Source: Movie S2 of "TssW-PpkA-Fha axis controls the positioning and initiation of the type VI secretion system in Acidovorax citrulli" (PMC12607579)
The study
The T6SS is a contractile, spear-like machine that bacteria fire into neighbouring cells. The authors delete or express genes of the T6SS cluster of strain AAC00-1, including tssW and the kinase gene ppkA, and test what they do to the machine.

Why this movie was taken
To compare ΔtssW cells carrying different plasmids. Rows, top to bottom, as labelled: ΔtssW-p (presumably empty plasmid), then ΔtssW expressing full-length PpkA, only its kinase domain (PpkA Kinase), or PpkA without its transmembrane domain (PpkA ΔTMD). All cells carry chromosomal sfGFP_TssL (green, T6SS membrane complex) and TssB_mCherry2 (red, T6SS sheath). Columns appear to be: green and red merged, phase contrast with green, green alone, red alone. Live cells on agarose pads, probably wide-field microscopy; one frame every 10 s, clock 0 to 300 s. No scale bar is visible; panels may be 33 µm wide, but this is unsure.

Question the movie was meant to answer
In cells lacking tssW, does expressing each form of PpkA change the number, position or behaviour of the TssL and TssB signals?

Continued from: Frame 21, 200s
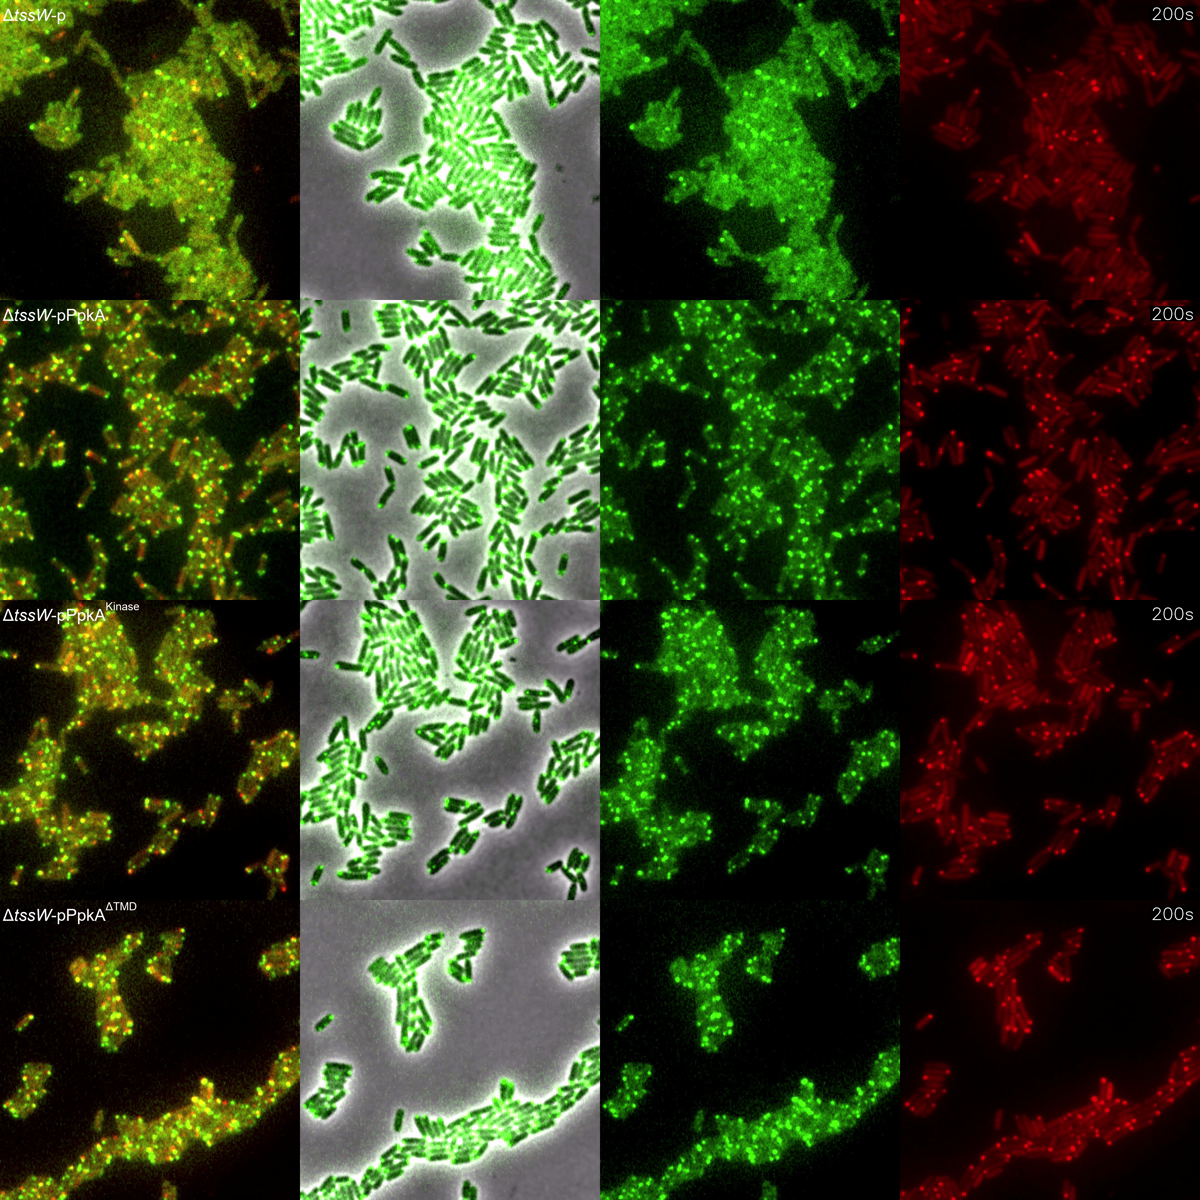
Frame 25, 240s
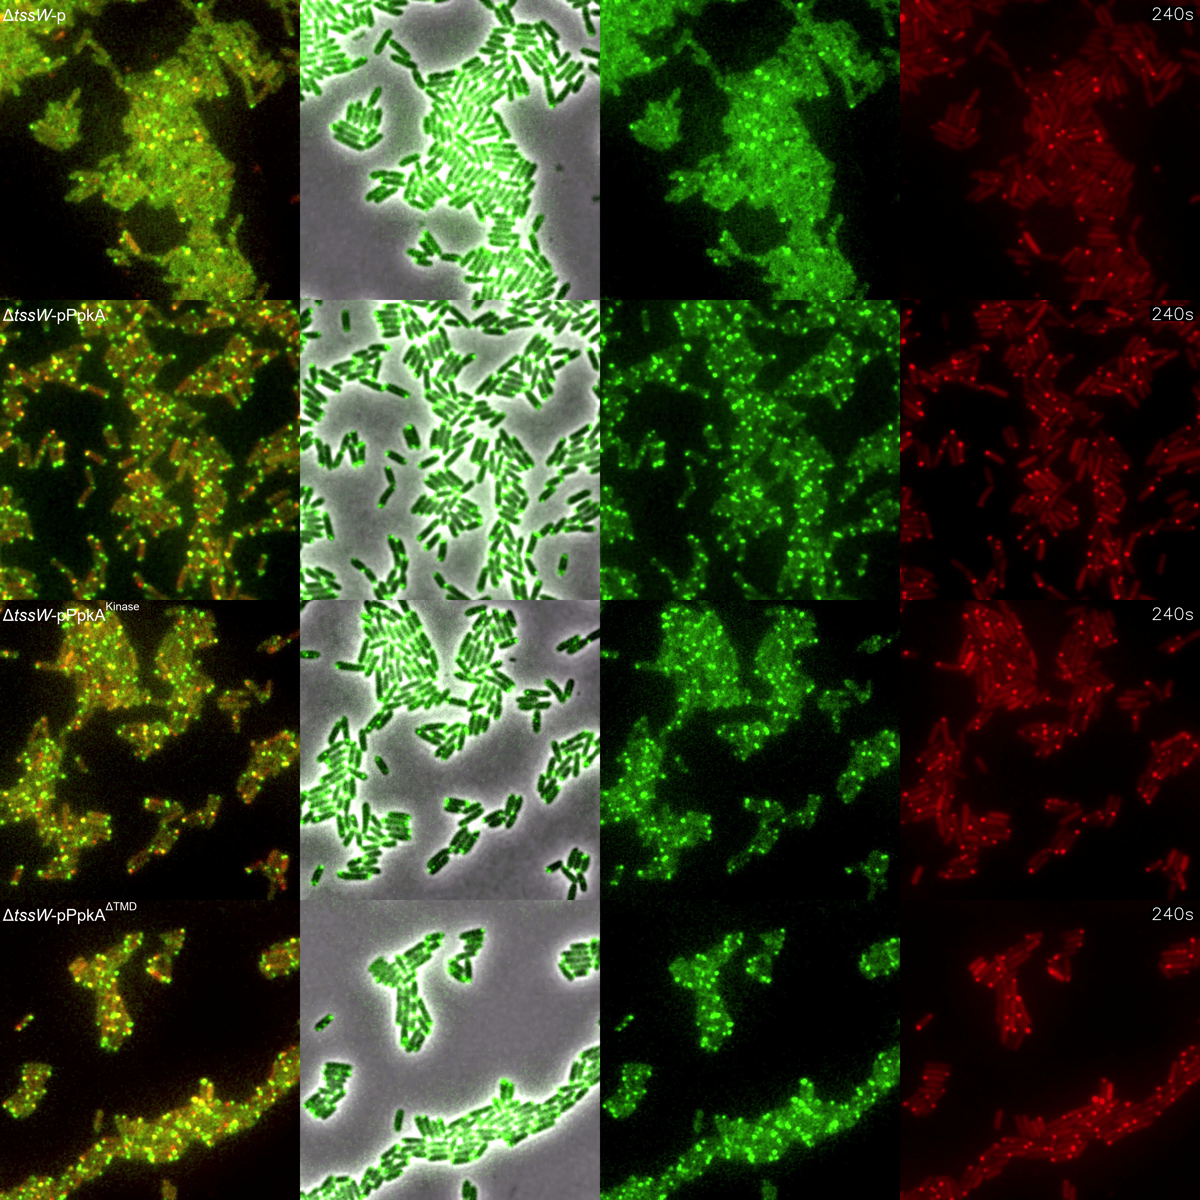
Several cells complete the return of TssB from focus to cytoplasm. Both isolated PpkA cells have mostly diffuse TssB by 240 s, about 200 s after the first built its focus and about 170 s after the second switched poles. Their cytoplasm brightens as the foci vanish, and the first cell's total signal hardly changes over these 40 s. This is disassembly, which ClpV probably carries out, and bleaching alone cannot explain it. TssL stays at the poles throughout, so these platforms stand without a visible sheath.

Across the whole PpkA population, TssB foci lost and gained over these 40 s nearly cancel, at about one in five each, so there is no general shortage of sheaths. Some platforms carry TssB and others do not, perhaps because baseplate docking or sheath initiation is intermittent; neither is labelled here.

In the control, the spots gathered earlier by one cell dwindle and its cytoplasm becomes even again, so the same cycle runs without added PpkA, only at fewer sites. The TssB-filled control cell is unchanged. The kinase-domain and ΔTMD cells also keep abundant TssL foci, so the difference from this control is sustained.

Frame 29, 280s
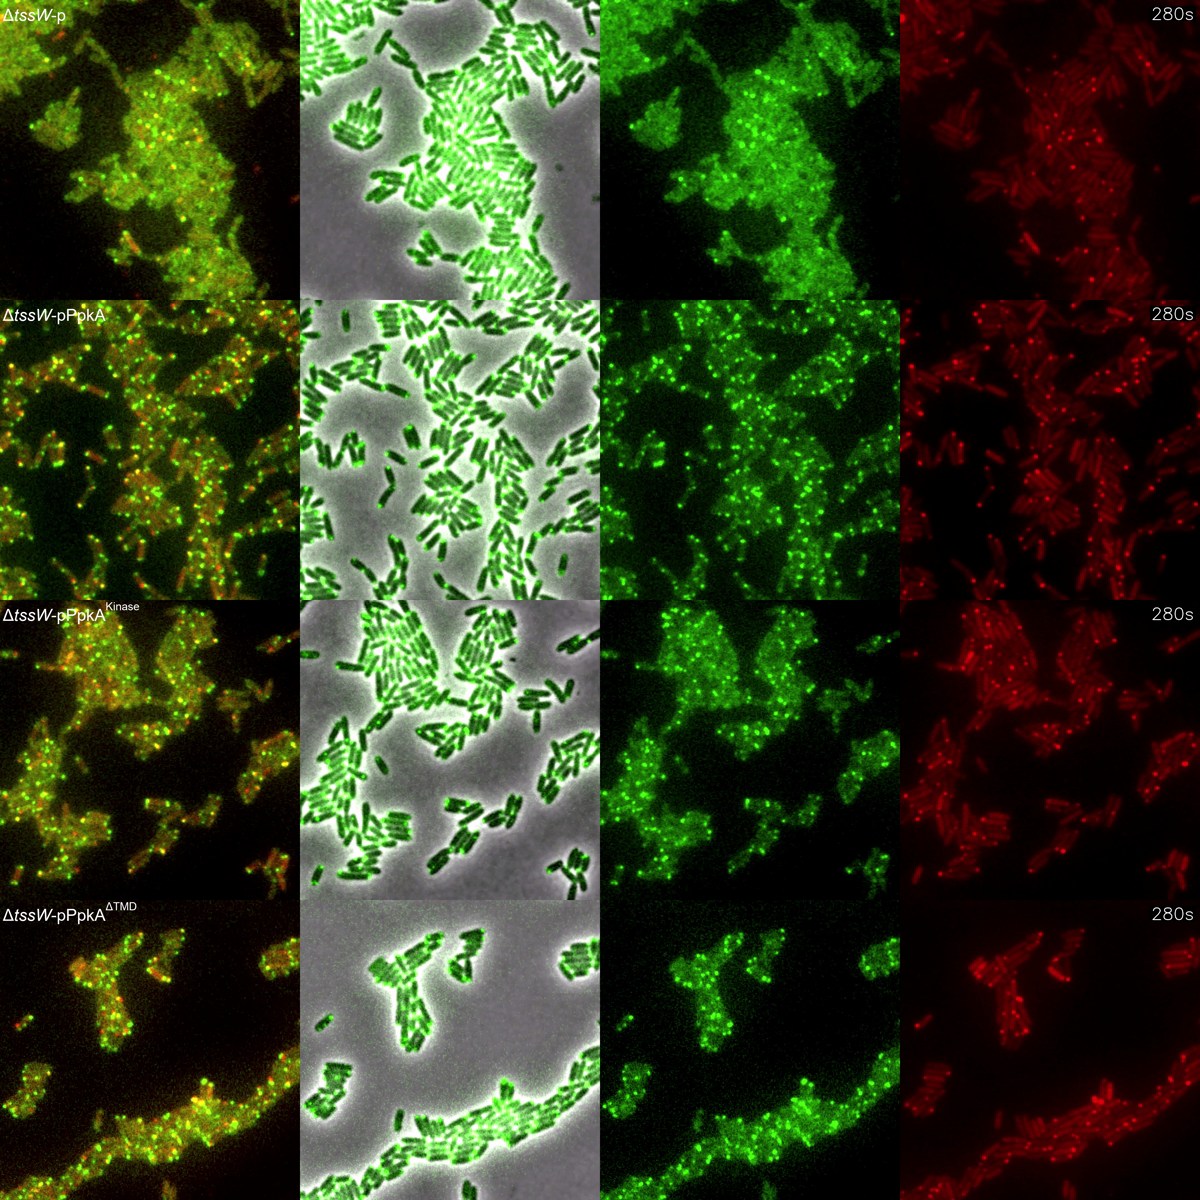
The cells rebuild TssB foci at places they used before. In the first isolated PpkA cell, TssB is diffuse until 260 s, begins to gather by 270 s and forms a clear focus by 280 s at the same pole as its earlier one, as the rest of the cell dims. The second isolated cell does the same from about 260 s, at the pole where its last focus stood, and also gains a weaker spot at the other pole. The third PpkA cell regains its focus by about 260–270 s at its former pole. Refocusing or bleaching cannot explain this, because the focus and the cytoplasm change in opposite directions. TssL stays at both poles of the two isolated cells, so reuse of a platform is the simplest reading, although a replaced complex at the same pole would look identical.

No focus visibly extends into a line and collapses, so assembly and disassembly are shown but firing is not.

In the control, the cell that had gathered its TssB is now almost evenly filled, and the TssB-filled cell is unchanged. All three PpkA forms keep more distinct TssL foci than this control.

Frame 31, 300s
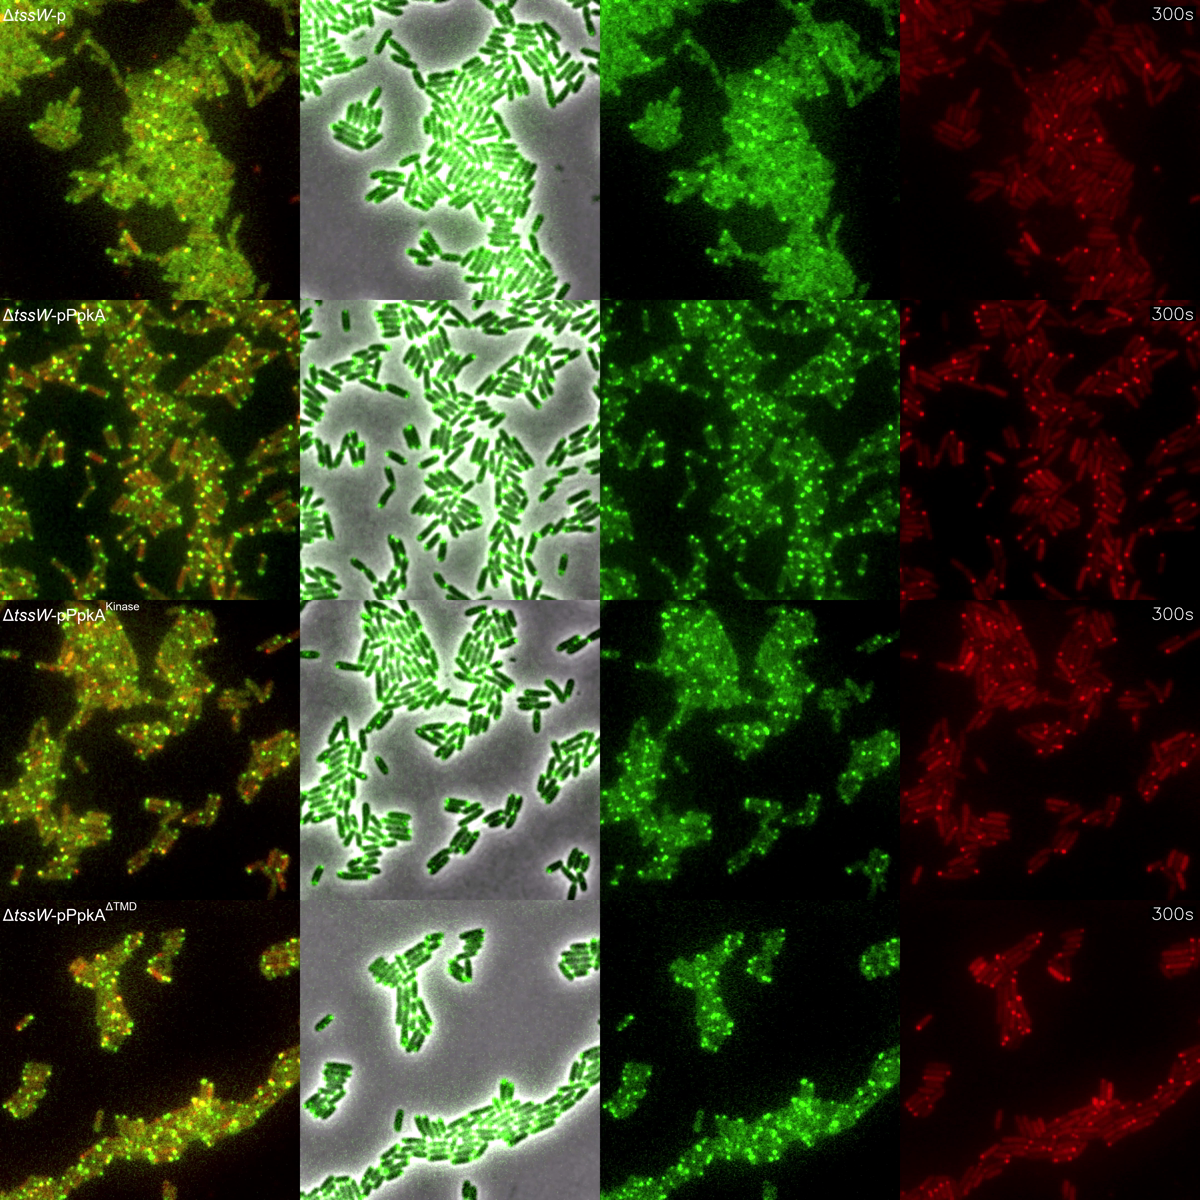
The machine ends the recording much as it began: cells expressing any PpkA form hold many TssL platforms at their poles and edges, while control cells keep most TssL dispersed, with few foci. In *Serratia*, phosphorylation of Fha by PpkA overcomes a block by TagF on membrane-complex assembly, and excess TagF leaves TssL diffuse (PMC6082577). Extra kinase could act in a similar way here, with its catalytic domain sufficient, but a catalytically dead mutant would be needed to show that phosphorylation is responsible.

The two isolated PpkA cells keep the polar TssB foci they have just rebuilt. In the small branched group of ΔTMD cells, several TssB spots stand out more by 300 s, perhaps from new recruitment, while the TssL foci do not sharpen, so a change of focus is not needed to explain them. Over the whole recording, TssB foci have become fewer or dimmer in every population, most in the control, through bleaching, disassembly or both. The control's TssB-filled cell remains unchanged. Without a wild-type strain or target cells in these panels, the cells show more assembly and continuing TssB turnover, not restored firing or killing.

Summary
The T6SS is built on a membrane complex containing TssL. In other T6SSs, TssB and TssC polymerise into a sheath at a docked baseplate, contract, and are recycled by ClpV. At 0 s, plasmid-control ΔtssW cells hold most TssL dispersed, with scattered TssL and TssB foci. Cells with any PpkA form hold three to four times as many clear TssL foci for the same cell area, and these largely keep their sites to 300 s.

TssB cycles between cytoplasm and foci. One isolated PpkA cell gathers TssB into a polar focus at 30 s, slowly releases it by about 230 s, and rebuilds it at the same pole by 280 s. Another moves its focus from one pole to the other at 60–70 s, loses it by 240 s and regains it from 260 s. Control cells do the same at fewer sites. One control cell is filled with TssB throughout, probably a cytoplasmic pool. No extension and contraction is resolved.

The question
Partly. All three PpkA forms go with more, sharper TssL foci than the plasmid control from 0 to 300 s, and with about twice as many TssB foci at the start. Foci favour poles and cell edges, with no clear shift between PpkA forms. About 65% of bright TssB foci lie at a TssL focus, against about 18% expected by chance, in the control as well. TssB turnover is similar with all three forms, so the kinase domain seems sufficient and PpkA's membrane anchor unnecessary. The baseline is less secure: in the paper's Movie S1, ΔtssW cells without plasmid hold about as many TssL foci as wild type, so this control field may not be typical. One field per strain, probable chromosomal *ppkA*, and no kinase-dead or expression control leave rescue of TssW loss unproven. Firing is not shown.

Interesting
1. TssB foci form and dissolve against the cell's own pool: the cytoplasm dims as a focus forms and refills as it fades. I am confident of this exchange in isolated cells; that ClpV drives the release is a guess. Test: faster imaging with and without *clpV*, plus photobleaching of single foci.

2. TssL platforms outlast TssB. TssL stays at a pole before TssB arrives and after it leaves, and TssB can return to that pole. Persistence is clear; reuse of the same complex is likely but unproven. Test: label a baseplate protein such as TssK and follow repeated TssB assembly at single TssL sites.

3. Some control cells run the same TssB cycle without TssW or added PpkA, and some of their TssB spots wander while TssL stays fixed. TssW or the kinase may mainly set how many platforms form. The events are clear; the cause is a guess. Test: count foci in many fields of wild type, ΔtssW and ΔtssW ΔppkA, with and without kinase-dead PpkA.

